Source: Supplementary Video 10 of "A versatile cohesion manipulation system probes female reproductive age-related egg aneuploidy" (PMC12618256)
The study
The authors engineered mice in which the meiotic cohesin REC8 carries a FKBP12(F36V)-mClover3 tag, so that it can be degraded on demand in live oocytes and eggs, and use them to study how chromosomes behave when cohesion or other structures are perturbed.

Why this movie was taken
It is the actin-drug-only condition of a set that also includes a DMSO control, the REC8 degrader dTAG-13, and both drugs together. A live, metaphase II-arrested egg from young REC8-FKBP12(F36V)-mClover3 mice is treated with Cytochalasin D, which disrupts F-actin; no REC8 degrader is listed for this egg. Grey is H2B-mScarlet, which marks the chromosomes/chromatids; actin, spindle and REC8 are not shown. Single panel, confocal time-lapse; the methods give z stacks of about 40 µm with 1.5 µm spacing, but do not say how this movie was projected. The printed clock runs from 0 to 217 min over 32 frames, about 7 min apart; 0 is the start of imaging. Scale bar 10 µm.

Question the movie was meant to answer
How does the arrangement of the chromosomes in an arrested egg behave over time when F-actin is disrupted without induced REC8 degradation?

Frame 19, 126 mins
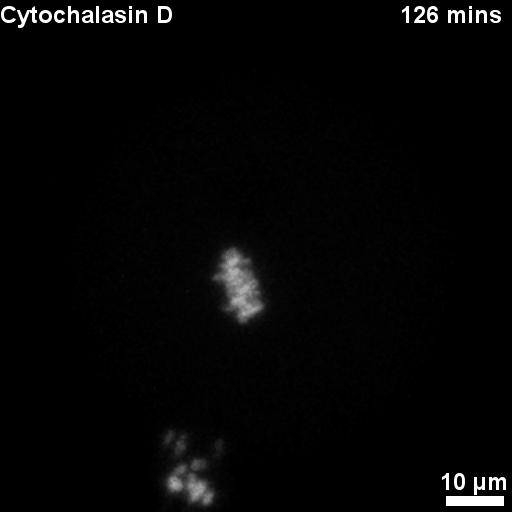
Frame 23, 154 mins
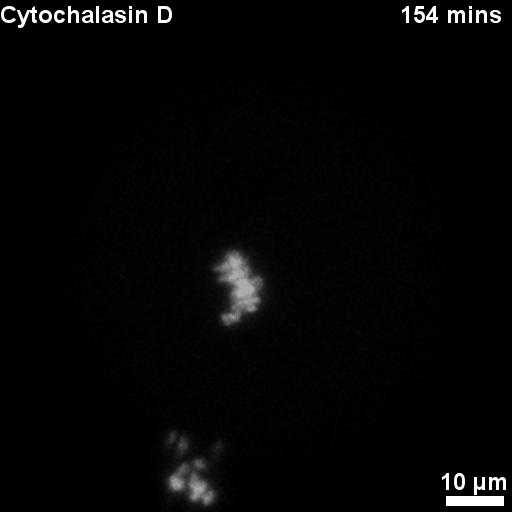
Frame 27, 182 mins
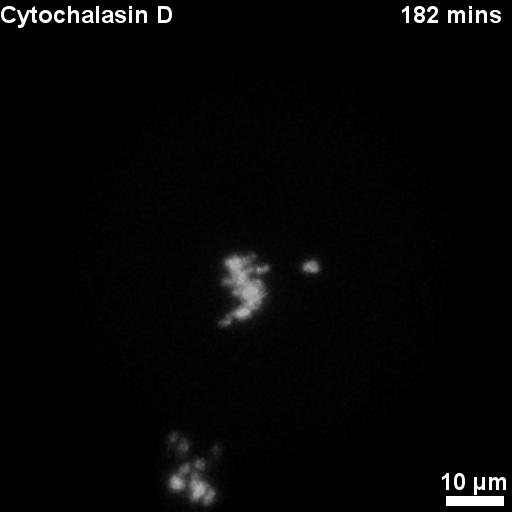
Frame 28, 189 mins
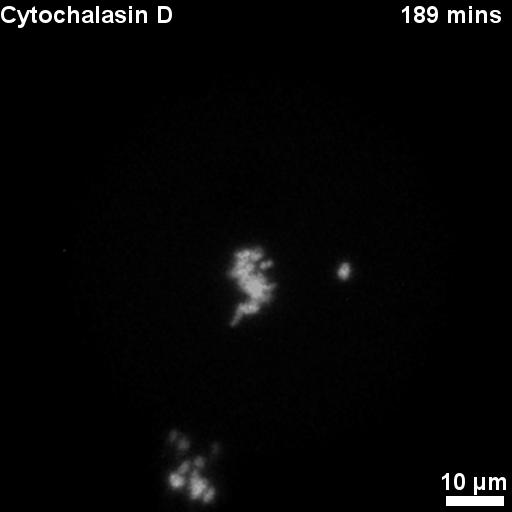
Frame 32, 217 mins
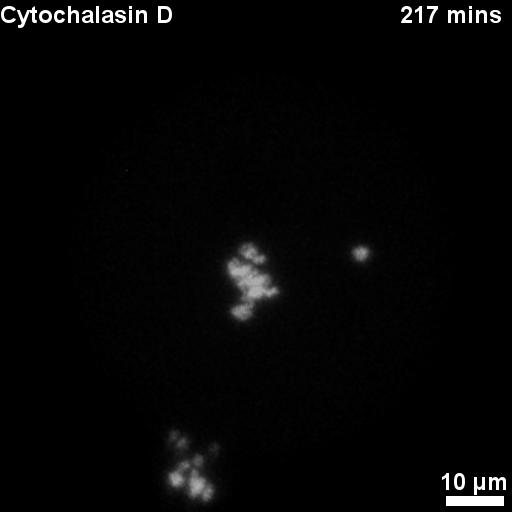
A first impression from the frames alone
Late stray runs at a steady fast speed, then stops abruptly about 19-20 µm out. Seen: after an arm protrudes at 168 min, a lobed piece is clear of the plate at 175 min. It moves about 6 µm in each of the next two 7-min intervals (0.8-0.9 µm/min), about 2 µm by 196 min, then hardly changes its distance from the plate. It halts well short of the faint egg outline, so the cortex is not an obvious stop. Early strays in the same egg moved at only 0.2-0.3 µm/min and reversed. Established: 0.24-0.28 µm/min is reported for mouse anaphase II (PMC2664963), and a usual mouse MII half-spindle is shorter than 19 µm. Inference: this looks like a switch to a second transport mode, such as dynein-like sliding along microtubules or loss of an actin brake, ending at a far-out pole, at a cytoplasmic microtubule centre or just beyond the spindle. One egg, projection only.

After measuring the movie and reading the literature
Stray chromosome runs outward, slows and parks
In an arrested mouse egg treated with an actin-disrupting drug, one chromosome piece left the group at up to 0.8 micrometres per minute, slowed down and parked about 20 micrometres away; somewhat slower and shorter run-and-park events occur in eggs without that drug, so nothing here requires a special transport mechanism.

A metaphase II egg holds its chromosomes at the spindle equator because sister chromatids are pulled to opposite poles. One that loses this balance should be pulled to one pole and stay there. Does the late stray in this Cytochalasin D egg do more than that? The decisive tests, imaging poles and kinetochores in 3D and acutely blocking dynein or microtubules, cannot be run here, so any mechanism is inference.

What is seen: with the polar body steady, the stray lies 6.4, 12.0, 16.2, 17.8, 19.5, 19.6 and 19.7 µm from the plate in frames 26-32. Its plate-relative speed is 0.80, 0.60, 0.24, 0.25, 0.01 and 0.01 µm/min. The first reader's steady 0.8-0.9 is laboratory-frame motion and includes about 1 µm of plate movement. It slows over several frames; it does not stop abruptly. The early stray was slower and rejoined the plate. The printed 7-min clock disagrees with the 6-min interval in Methods.

Run-then-park also occurs without the actin drug, in 2 of 2 dTAG-13-only eggs (Videos 11 and 6), and in the one egg with both drugs, but by the same criterion not in GFP TRIM-Away; the DMSO egg had no strays. In Video 11 strays park on both sides at 15-18 µm for over 100 min, and a later stray settles beside the first. Shared, two-sided parking fits spindle poles.

Measurements against this reading: the main event is the extreme. Its two-interval mean of 0.70 µm/min exceeds 0.57 and 0.49 in the dTAG-13-only eggs, and its 19.7 µm exceeds their maximum of 18.4. An actin brake could add speed, yet the other Cytochalasin D egg reached only 0.43 over two intervals. One egg per condition cannot decide. A separate transport mode is neither needed nor excluded.

The source's Fig. 4 shows this stray and plots counts and scattering volume; I found no speed or stopping distance. The nearest paper, PMC9858517, already reports frame-to-frame speeds, faster outward movement and fewer realignments in Cytochalasin D with reduced Rec8, and dependence on microtubule dynamics. The 0.24-0.28 µm/min anaphase II value is a mean from few events, not a limit.

What is left is small: one far stopping distance, and a piece that may be an unsplit chromosome, carrying 7.3-7.9% of the signal against 2.8-3.5% for the early stray. Projection, clipping and the lack of a centromere marker leave that untested.

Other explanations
(1) Same poleward pulling made faster by loss of an actin brake: about 50% as a contributing factor; published (PMC9858517). For: the main event is the fastest sustained run. Against: the other CytoD egg (Video 12) reached only 0.43 over two intervals, below both dTAG-13-only eggs. One egg with strays per CytoD condition cannot settle it. (2) Second transport mode such as dynein-like sliding: about 10%. For: the late stray is clearly faster than the early one in the same egg. Against: intermediate speeds (0.4-0.6) in other eggs and gradual slowing; no test of two speed classes was possible with 2 strays at usable length here. (3) Stop at a cytoplasmic microtubule centre: about 10%. Two-sided parking in Video 11 (1 of 1 egg with one well separated stray per side) favours poles there; this egg has one parked stray, so not excluded. (4) Drift, focus or missing frames creating the event: <5% (polar body steady, brightness constant); but projection hides z motion and the interval is 6 or 7 min.

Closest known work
PMC9858517 (Sci Adv 2023, opened), nearest: MII mouse eggs, 3D frame-to-frame speeds of strays away from the equator at 5-min intervals; significantly faster in CytoD than DMSO in eggs with partly degraded Rec8; realignment about 31% versus about 62%; slower when microtubule dynamics are blocked; 'actin brake' model. Same: outward runs, reversals, speed readout, actin and microtubule dependence. Differs: those speeds are in partly Rec8-depleted eggs, and no stopping distance was found in the passages read; the numeric speed plots could not be viewed. What is left as new: only the stopping distance in this one egg and the possible unsplit chromosome. PMC2664963 (opened): 0.24 and 0.28 µm/min in anaphase II (n = 3 each). PMC8629431 (opened): transferred univalents move back and forth between poles in MII-type oocyte experiments, so whole chromosomes can travel to poles; a different experiment. PMC12618256: source.

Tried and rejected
Drift: rejected. Stray fading out of focus: rejected. Abrupt stop: rejected (0.80, 0.60, 0.24, 0.25, 0.01 µm/min). CytoD-only run-and-park: rejected (2 of 2 dTAG-13-only eggs). First linking allowed mis-pairing: its 1.03 in Video 12 (brightness ratio 1.93) and 0.65 in Video 6 (0.59) are dropped; repeated with brightness matching. Even so, links in crowded Videos 12 and 8 remain doubtful (strays change shape and brightness between frames). Equal-size match to the main event in another movie: looked for and not found. DMSO speed: not testable, no strays.

